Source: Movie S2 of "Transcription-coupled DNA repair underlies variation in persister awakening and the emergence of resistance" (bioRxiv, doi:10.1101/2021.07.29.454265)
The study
The authors treat stationary-phase Escherichia coli (BW25113) with the fluoroquinolone antibiotic ofloxacin and study how persisters, the few cells that survive and can regrow, recover once the drug is removed. They compare the wild type with mutants lacking DNA repair genes, including uvrA, uvrB and uvrD.

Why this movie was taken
Movies S1-S2 are cited together for single-cell time-lapse of recovery in these strains. The genotype in this file is not stated; it may be the wild type or one of the deletion mutants. Cells were treated with 5 µg/mL ofloxacin for 5 h, washed twice, and spotted on an LB agar pad without the drug. Single panel, phase contrast, 100X objective, with no fluorescent marker; cells look dark on a lighter background. Images were taken about every 15 min; the printed clock runs from 0.505 to 1088.801 min (about 18 h) over 76 frames. No scale bar is visible in the frames supplied.

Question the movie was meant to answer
What do individual cells do in fresh medium after the antibiotic is removed, when, and do all cells behave alike?

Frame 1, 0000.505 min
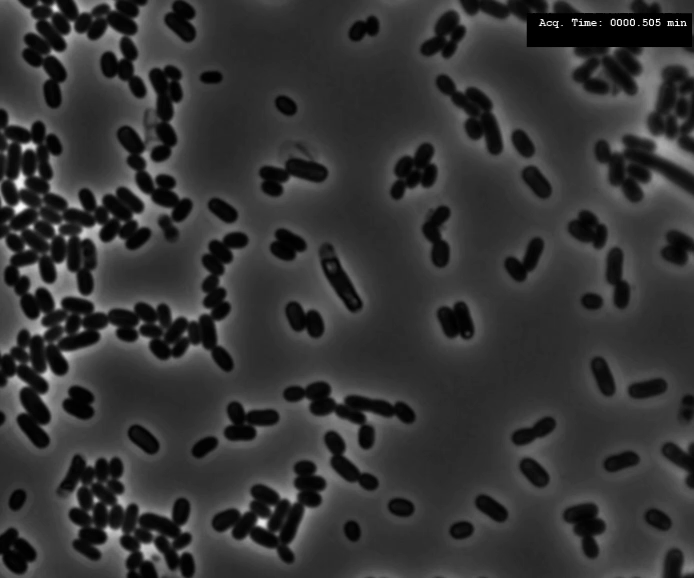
These are E. coli cells that had stopped growing for lack of nutrients before ofloxacin reached them. Ofloxacin traps DNA gyrase and topoisomerase IV on cut DNA, and these complexes can become double-strand breaks, especially when replication and transcription restart. In other work, such breaks activate RecA and the SOS response, which blocks division through SulA and raises repair proteins, including UvrA, UvrB and UvrD of nucleotide excision repair. With the drug washed out and LB beneath them, the cells can grow again, so the movie asks which of them repair their chromosomes well enough to divide; the genotype here is not stated.

At this moment the population still looks stationary. Most cells are short, plump rods or near-ovals, singly or in clumps, the form starved E. coli take after dividing without much growth. Nearly all are evenly phase-dark, so they have kept a dense cytoplasm and an intact envelope: five hours of drug has not lysed most of them. That does not make them viable, because fatal DNA damage is invisible here. A few are already different: pale, collapsed remains beside some cells are probably lysed ghosts, one longer rod has phase-light gaps in its cytoplasm, and a filament lies among the clumped cells. Nothing yet marks out a persister.

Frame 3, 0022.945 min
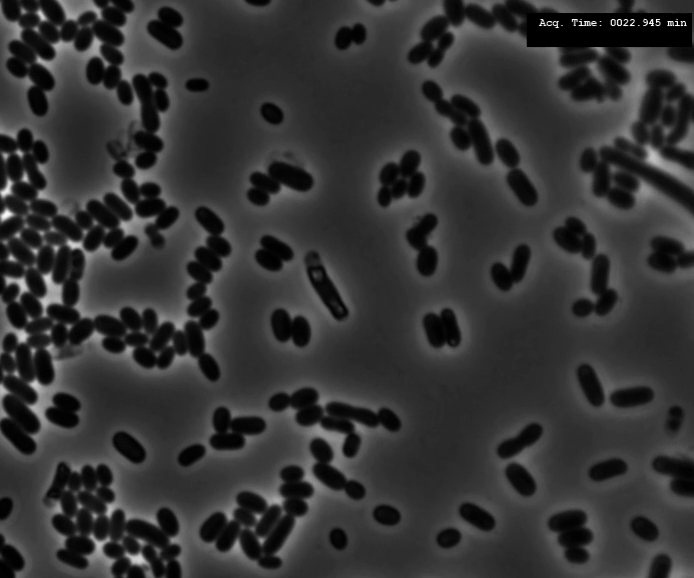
The first clear response is death, not division: a few cells lyse within about 12 minutes of reaching LB. At least three dark, apparently intact rods on the edges of the clumps are replaced by pale, smeared remains, one beside an existing ghost, supporting the earlier reading of such debris as lysed cells. Their envelopes failed and the dense cytoplasm escaped. This is fast for a death program started only on the pad, so these cells were probably already weakened by the drug or starvation, and the washes, osmotic change or renewed wall remodelling may have tipped them over. No further clear lysis follows by 23 minutes.

Most others stay dark, and many look slightly longer and plumper, as expected if nutrients are restarting water uptake and biosynthesis, though a focus change may exaggerate this. No cell has visibly divided. Early swelling need not mean repaired DNA, so persisters remain indistinguishable; the filament and the rod with phase-light gaps persist.

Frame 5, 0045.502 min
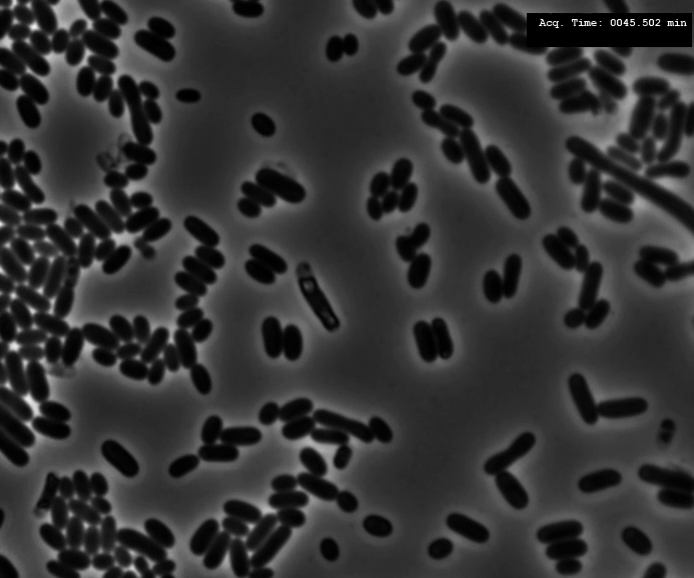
Many cells are now plainly growing without dividing. Isolated rods lengthen by roughly a tenth to a quarter while keeping about the same width, and two neighbours that were separate now touch. This gradual lengthening strengthens the earlier reading that nutrients restarted biosynthesis, since swelling alone would probably also widen the cells. The filament's visible end advances past its neighbours, most simply by continued elongation along its length, though sliding is possible.

The response is uneven: several small ovals barely change, and the rod with phase-light gaps stays inert, so it is probably dead or badly damaged. I see no clear new lysis; the pale debris in and beside the clumps was already there at 23 minutes, so the early burst of lysis seems to have passed.

No new division is evident. SOS-induced SulA could be blocking FtsZ, but cells leaving starvation also need time before their first division, so 45 minutes cannot separate the two. Elongation shows working metabolism, not a repaired chromosome, and persisters cannot yet be identified.

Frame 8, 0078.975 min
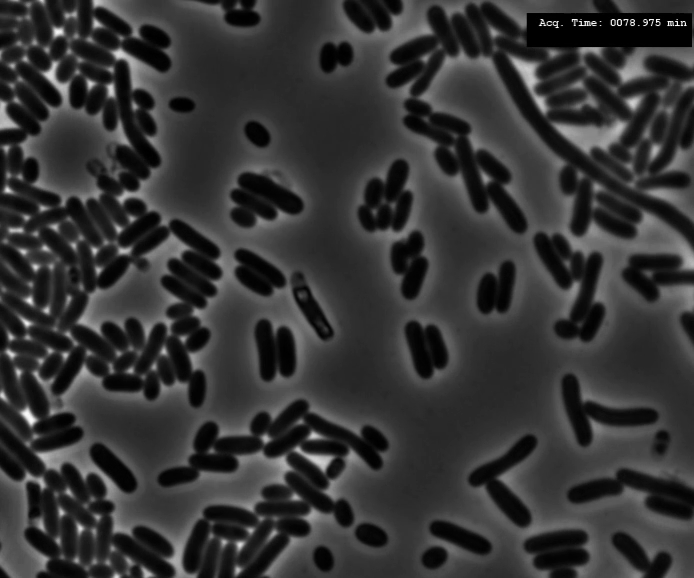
The cells have moved from a hesitant start into sustained growth with no division. Many rods lengthen by about 40% in these 33 minutes, well beyond their earlier gain, while their width stays the same or narrows slightly. Wall synthesis is therefore going mainly into the side walls rather than a septum, and I see no clear new division.

The filament's visible end pushes steadily past its neighbours to another clump, slightly faster with time. Growth distributed along a long body would do this, and it makes simple sliding less likely, though its other end is out of view.

Neighbouring ovals in the same medium barely lengthen, so nutrient supply alone is unlikely to explain the split; damage or dormancy probably does. No new lysis is clear.

An SOS block on division is becoming more plausible, but these rods started short and may only now be nearing division size. Vigorous growth does not identify a persister.

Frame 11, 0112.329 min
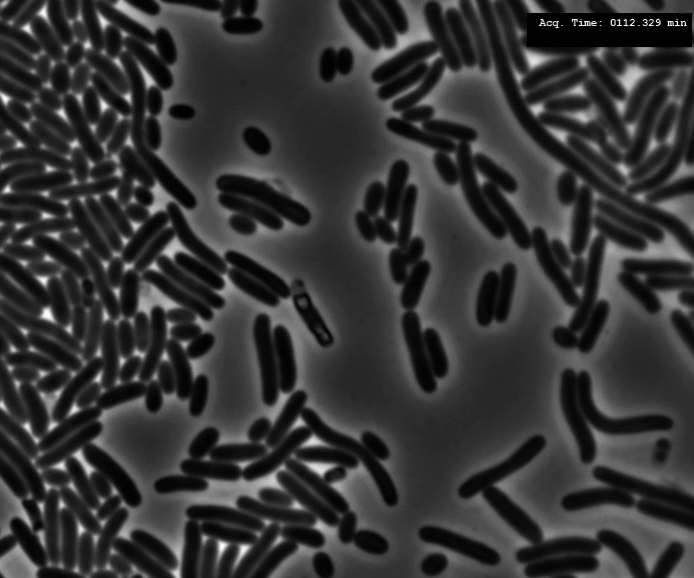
The growing cells are becoming filaments: their mass and wall keep increasing while septation lags further behind. Many free rods add another 25–45% in length in 33 minutes at nearly constant width, and I can resolve no new division. Counting earlier gains, several have about doubled, and undamaged E. coli leaving starvation in LB would commonly have begun dividing by now. This favours a division block, probably SOS-driven SulA holding back FtsZ, although the movie has no untreated control and shows neither protein.

Growth now has mechanical consequences. Lengthening cells close the open space inside the large clump, crowding the ghosts, and some rods bend as neighbours obstruct their ends.

The split deepens: several isolated ovals stay almost the same size despite free space and nutrients, so crowding cannot explain their arrest. One small cell in the lower clump develops a phase-light patch, perhaps early loss of cytoplasm. Neither filamentation nor arrest yet predicts survival.

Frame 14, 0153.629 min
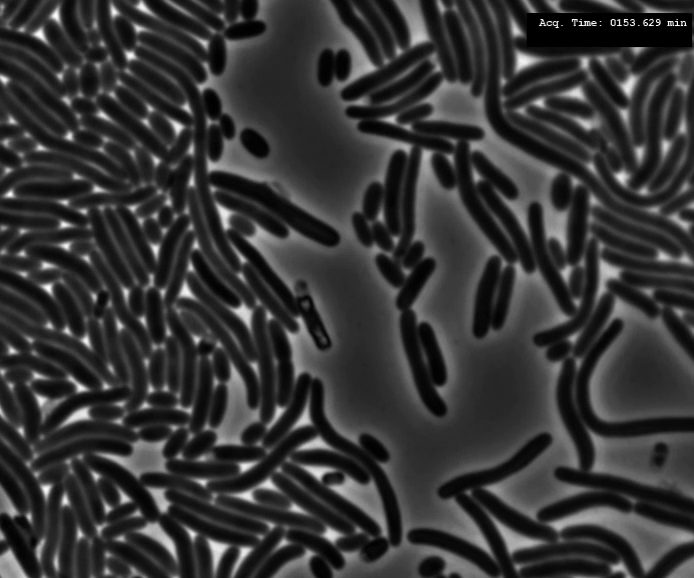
The filamenting cells keep building mass, and many free rods add roughly 30–50% in length over 41 minutes, with one bent filament growing faster and leaving the field. Their width hardly changes, so the wall still extends mainly along the sides. The growing cells push into one another, align side by side and nearly close the gaps within the large clump, shoving inert ovals outward.

One rod at that clump's edge, beside a longer unconstricted neighbour, develops a notch near its middle by about 139 minutes, which is deeper now. This is the first good candidate for septation, suggesting that FtsZ has been released in this cell. Separation is not certain, nor is it known whether its chromosomes are repaired.

Death now reaches some cells that had stayed short. Between 123 and 139 minutes, one in the large clump collapses into a shrunken remnant with pale debris, and one in the lower clump turns mottled. Arrest therefore did not guarantee survival, although other ovals remain intact and could be dormant or dead.

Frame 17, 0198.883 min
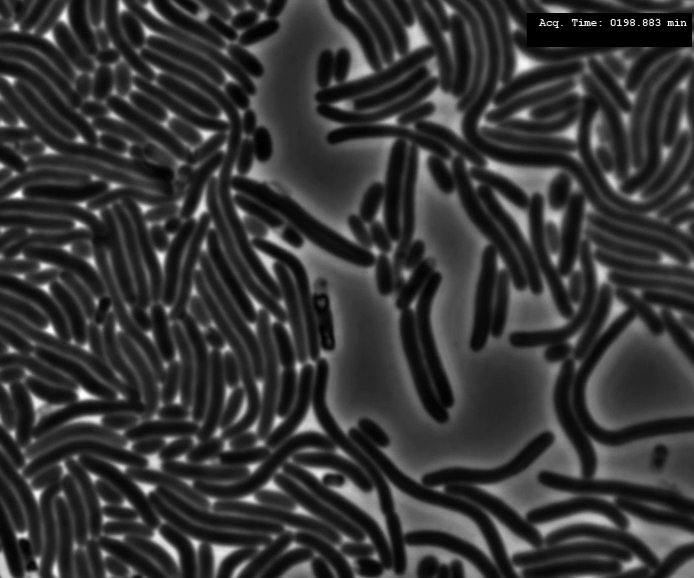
The cells are still filamenting, but growing neighbours now differ sharply. Of two touching rods in the central open area, one about doubles in length, mostly after 169 minutes, while the other gains under a tenth. They share the same medium, so internal damage or repair state is the likelier cause. A filament near the lower clump advances steadily through open space, consistent with growth along a long body.

The notched rod now looks like two slightly offset cells, so septation is probably complete, though each half grows little. Another long filament narrows near one end, a possible asymmetric constriction. Division may therefore be escaping its block in a few cells, but continued growth of daughters is needed to identify a persister.

Between 169 and 184 minutes, the rod beside the thick filament loses contrast in one stretch, leaving a compact dark stub, probably local collapse or lysis of one compartment. In the large clump, crowded filaments buckle and perhaps overlap. The isolated paired ovals remain arrested.

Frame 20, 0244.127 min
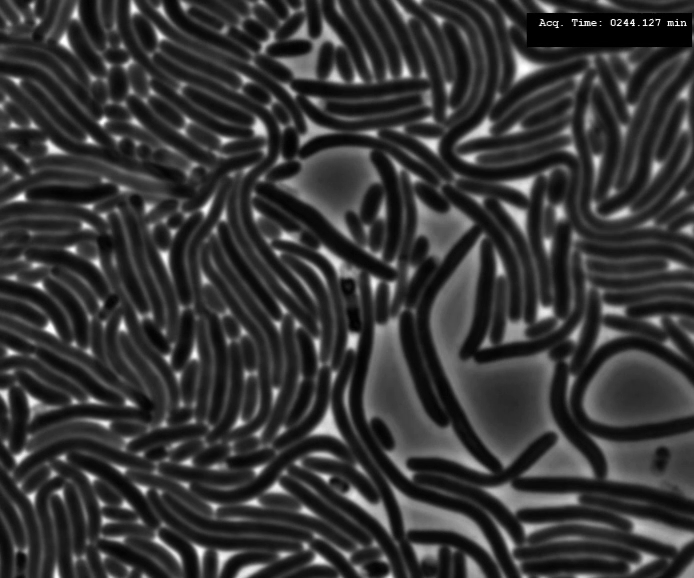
Filamentous growth still dominates, and the uneven repair or damage states among neighbours now show in their growth rates. In the central touching pair, the faster cell doubles again in 45 minutes, gaining about a quarter of its length in every frame, while the other hardly changes. Both its ends advance, and a constant fractional gain is exponential growth, as expected when new wall is inserted along the whole body. It is now roughly twenty widths long without a visible septum, so growth and division remain uncoupled; persistent SOS inhibition of FtsZ is still the likely, untested cause.

The filament narrowed near one end keeps that site and is now offset there, strengthening the case for asymmetric septation, though separation is unproven.

Crowding carries non-growing cells passively: the thick filament and the collapsed stub shift without lengthening, and the isolated ovals stay arrested, some rotated by neighbours. Other filaments bend or arch against obstacles. The rod with phase-light gaps, inert from the start, decays further between 214 and 229 minutes: its middle turns pale, leaving two dark fragments in a common outline. No dividing lineage yet marks a persister.

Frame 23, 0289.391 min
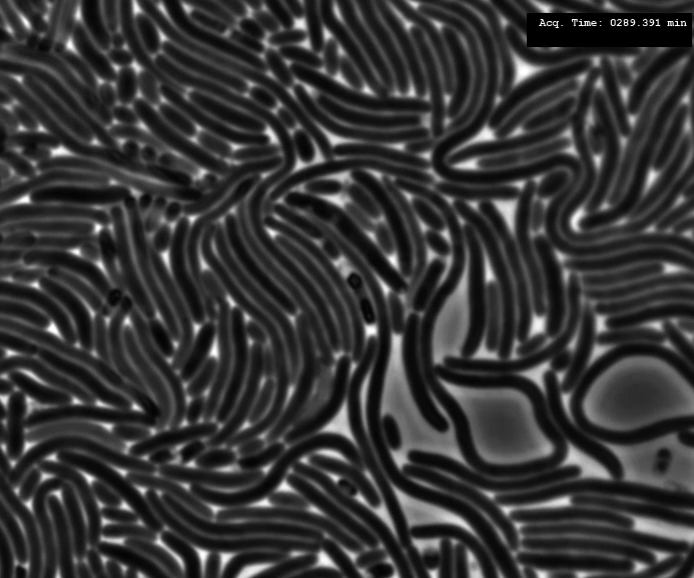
Filamentation continues, with no clear new septation, and wall growth now outruns the free space. The faster cell of the central pair roughly doubles in contour length again. Its leading end bends along a neighbour by 259 minutes and loops back to its own body by 274. Over the next 15 minutes the rounded loop is squeezed and folded. The cell narrows only slightly, by roughly 15% while its partner keeps its width, so the bending probably reflects ongoing side-wall insertion in a flexible cell whose ends and sides are blocked, rather than directed movement. Its partner and the isolated oval still scarcely grow, although open space remains beside them.

Elsewhere growing cells close the space beneath the arched filament, carrying small ovals along. Death probably continues: the thick filament, which had already stopped lengthening, develops phase-light gaps by 289 minutes, suggesting cytoplasmic loss, and a patch in the large clump turns pale, perhaps from lysis or cells leaving focus. Fast growth without division still does not identify a persister.

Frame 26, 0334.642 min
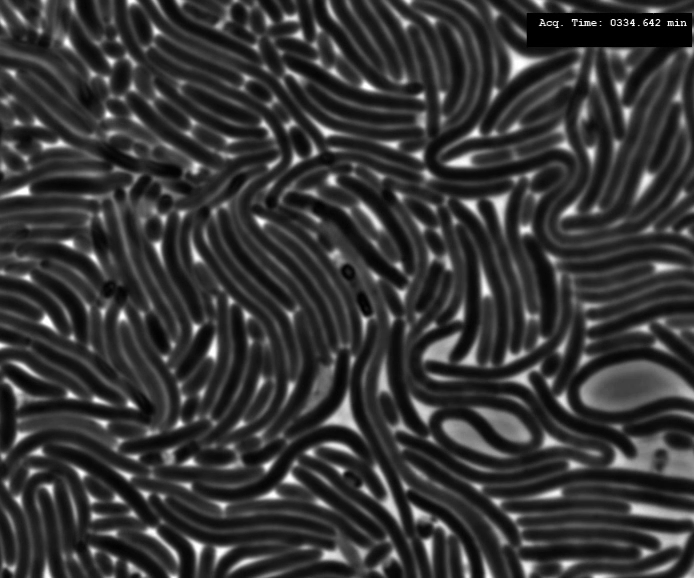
The looped cell, the fastest-growing filament in view, has begun to divide. It keeps adding wall first: by 304 minutes its free end slides along its own body into a neighbouring gap while its middle buckles into a hairpin, and it measures roughly 60 widths, about seventeen times its length at plating. I see no clear septum then. By 319 minutes its other end, lying beside the column of upright filaments, has separated into a short terminal rod, about as long as the starved cell was, and a longer piece; the new ends slide past each other by 335. Cutting near the pole of so long a cell means the first septa are far from its middle. FtsZ has probably escaped its block here, although most of the filament is still undivided. This is the best persister candidate so far, but its pieces must divide again.

The hairpin becomes an S inside the loop, and one fold is squeezed outward toward the field edge; the wall stays intact through tight bends.

The other filaments show no such division. Death continues: a cell beside the lower-central gap fades to a pale remnant with debris, and another near the lower edge turns pale by 319 minutes, consistent with lysis. The isolated oval is pinned between lengthening filaments but stays small.

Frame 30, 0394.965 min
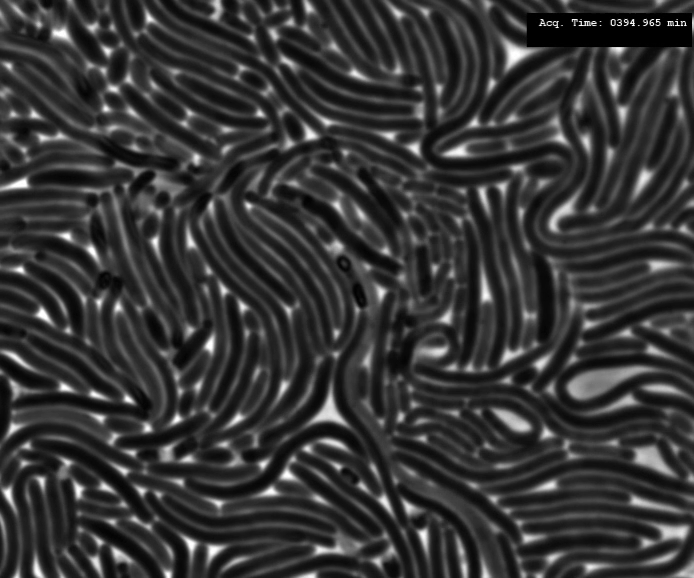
The looped filament is breaking up into a dividing lineage, the first convincing persister. Division started at the end beside the column of parallel filaments and now reaches other parts: by 350 minutes its folded lower arms and the fold near the field edge have new cuts, a free end appears inside the fold by 365, and by 395 short, narrow rods with repeated septa fill both places. The slender rods of the centre-right area are therefore its pieces, still lengthening and splitting, not invading neighbours. FtsZ has probably been released as SOS subsided after repair, though neither is visible. Cuts at many sites within an hour fit a filament already spaced for division; in other work, filaments starved of FtsZ keep their potential septation sites and use them when FtsZ returns (PMC5061873).

Not all of the filament divides at once. Its leading end stays long, hooks around the tip of an arrested neighbour and curls tightly in the pocket there. Other pieces squeeze into narrow gaps and seem to overlap in places.

Most filaments in the large clump barely lengthen, so their growth has probably stalled through damage or crowding. Filamentation by itself therefore did not foretell recovery, since both the survivor and the stalled cells went through it.

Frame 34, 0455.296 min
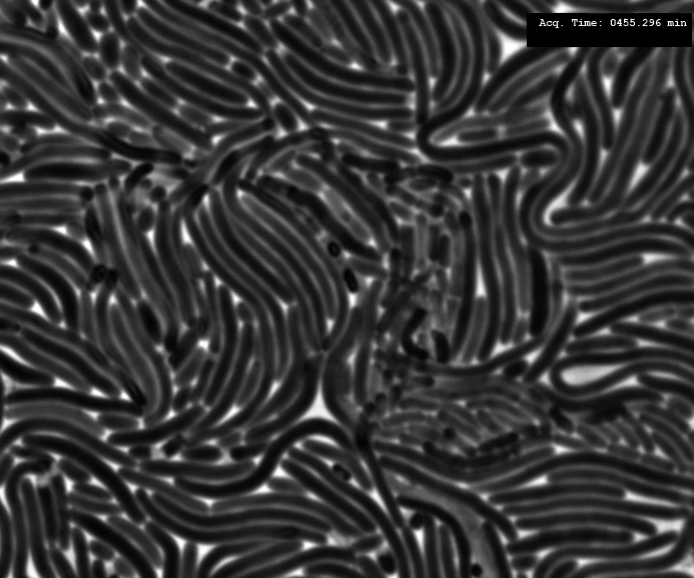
The recovered lineage has entered sustained growth with regular division, confirming that persister descendants are regrowing. Slender cells beside the hooked segment and inside the lower loop keep splitting into short rods. They fill the loop's remaining pocket by about 425 minutes, and more short rods pack the gap farther along the lower edge. These patches come from different parts of the same filament, whose fold reached that edge before it broke up, so one survivor accounts for all of them. Repeated division suggests that SOS has subsided and that these cells can replicate and segregate usable chromosomes.

Once the gaps are full, growth seems to go upward as well as outward. From 425 to 455 minutes, dark and blurred patches suggest cells stacking, which also hides individual septa. The hooked segment gives way to short rods with a dark curved piece lying among them, though overlap could mimic division. Filaments on the large-clump side are pushed away, narrowing the open junction there.

Most filaments hardly lengthen, even beside the remaining pockets. Crowding alone is therefore a weak explanation for their arrest; unresolved damage is likelier, though local nutrient depletion remains possible.

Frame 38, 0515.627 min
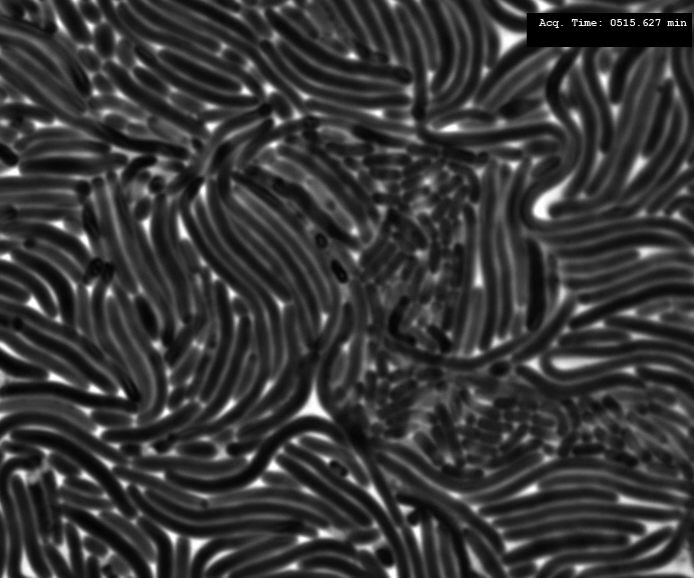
The recovered cells keep dividing and are getting shorter with each split. Beside the dark curved piece and in the lower pocket, the slender rods of an hour ago give way to many more, roughly half-length cells in small side-by-side blocks. Septation is therefore now outpacing elongation, the reverse of the filament stage. The cells may be returning to normal size as SOS fades, or dividing reductively as local nutrients fall; overlap in the stack also hides some cell ends.

The lineage makes room by pushing: the inert dark ovals to its left shift by about one cell width, the bent filament above is flattened, and a pale, wide strip below, probably a dead filament, is squeezed nearly shut. These shifts are small for so much division, so cells are probably still stacking upward.

The neighbouring filaments mainly move passively, with little lengthening and no clear septa. The curved dark piece also stays undivided over this hour. If it is a remnant of the hooked segment, then even within one recovering filament the parts regain division at different times; it lies above the others, so its origin is uncertain.

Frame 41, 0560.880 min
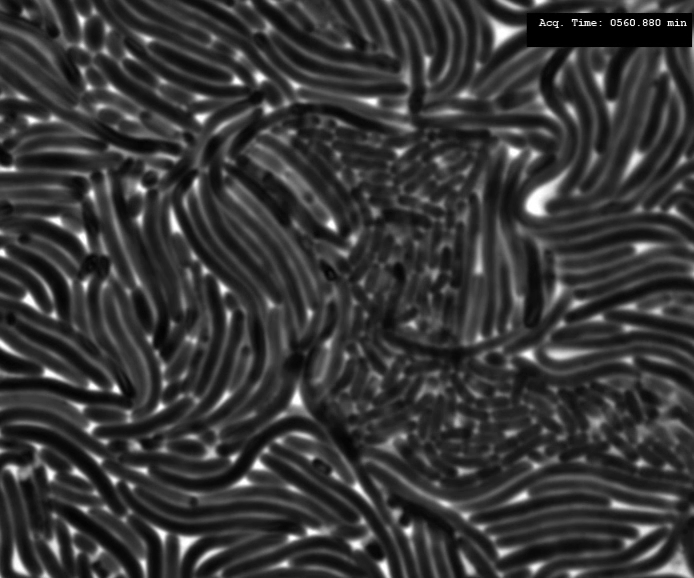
The recovered cells keep dividing, and their growth now spreads sideways as well as probably upward. Short rods extend beneath the arched filament and bow it away from them over three successive frames. In the lower pocket they replace blurred, light patches with packed rods and press the filament below outward. Around the left end of the long curved filament, the two patches of dividing cells now nearly meet, so the descendants of one broken-up filament are closing into a single microcolony around the arrested cells between them.

Rod length changes little this time, which suggests that elongation and septation are coming back into balance rather than continuing to shorten the cells.

Most filaments still move passively: those to the left shift away by roughly a cell width, without clear lengthening or septa. Active division right beside them argues against general nutrient exhaustion as the cause of their arrest, and favours unresolved damage. One neighbouring wide filament stays pale and granular, probably dead. The curved dark piece is overrun or hidden by small cells, so its fate is unclear.

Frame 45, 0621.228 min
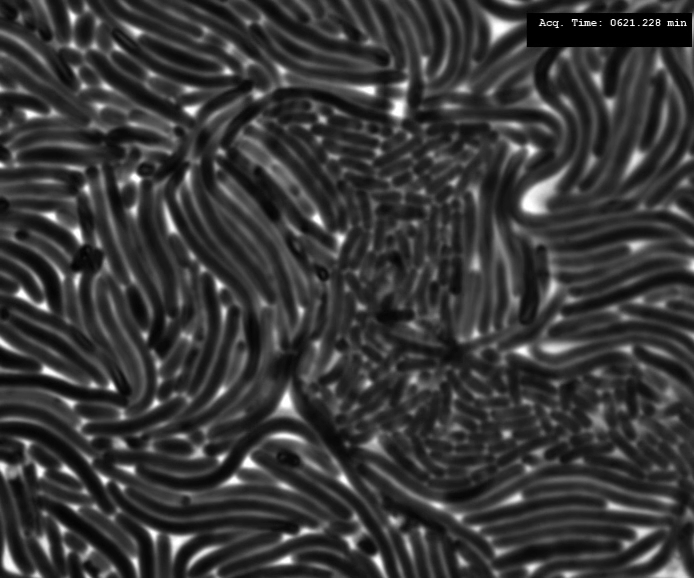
The recovered cells are still dividing, but their outward expansion seems to be slowing. Short rods beneath the arched filament resolve into more files and lift it mainly before about 591 minutes, and it moves little afterward. The filaments on the lineage's left also shift by up to about a cell width, mostly early. Local nutrients may be falling and growth slowing, or resistance from the packed neighbours may be rising; continued upward stacking could also hide growth.

Rods stay short, with no return to filamentation, so division remains coupled to growth in these descendants. They nearly close the slit beside the upright filaments. The long curved filament between the two patches loses its continuous outline as small cells cover or displace it; overlap prevents calling this division or breakage.

Neighbouring filaments show no clear septa or lengthening. Near the lineage's left edge, an oval with a dark rim and light centre becomes visible, possibly a damaged cell or one tipped out of plane.

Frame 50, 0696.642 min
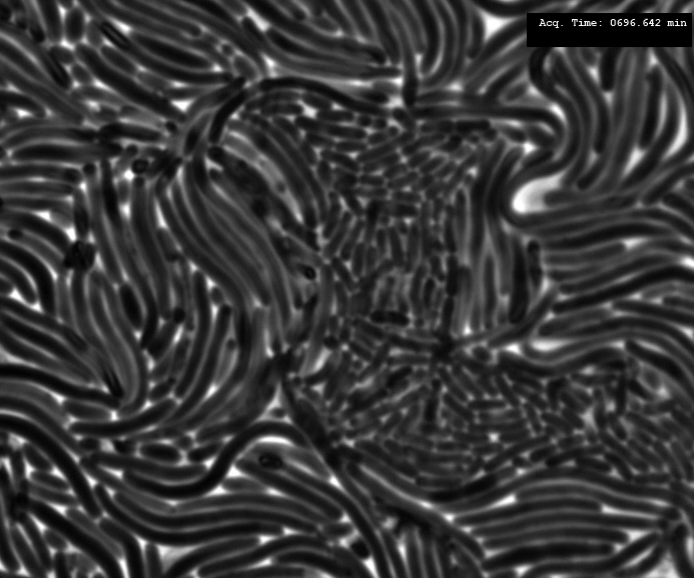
The recovered lineage has slowed markedly but still gains ground, so its growth is fading rather than stopped. Over 75 minutes, its short rods lift the arched filament by only about half a cell width and press the lower-left filament border outward a similar distance. The pale junction beneath that border narrows, and a small body of uncertain origin lies in it from about 636 minutes. The rods stay short, with no return to filamentation, so any renewed SOS arrest is unlikely to explain the slowdown. Nutrient or oxygen depletion in this dense patch, with entry into stationary phase, is likelier, though confinement and hidden stacking remain possible.

The surrounding filaments neither clearly lengthen nor septate, even beside remaining pockets, which extends their long arrest. Next to the pale granular filament, a dark one breaks up into mottled patches, probably through cytoplasmic decay or overlap with small cells. Most others keep their contrast: an intact body has outlasted growth, but cannot prove viability. No second recovering lineage is evident among the distant filaments.

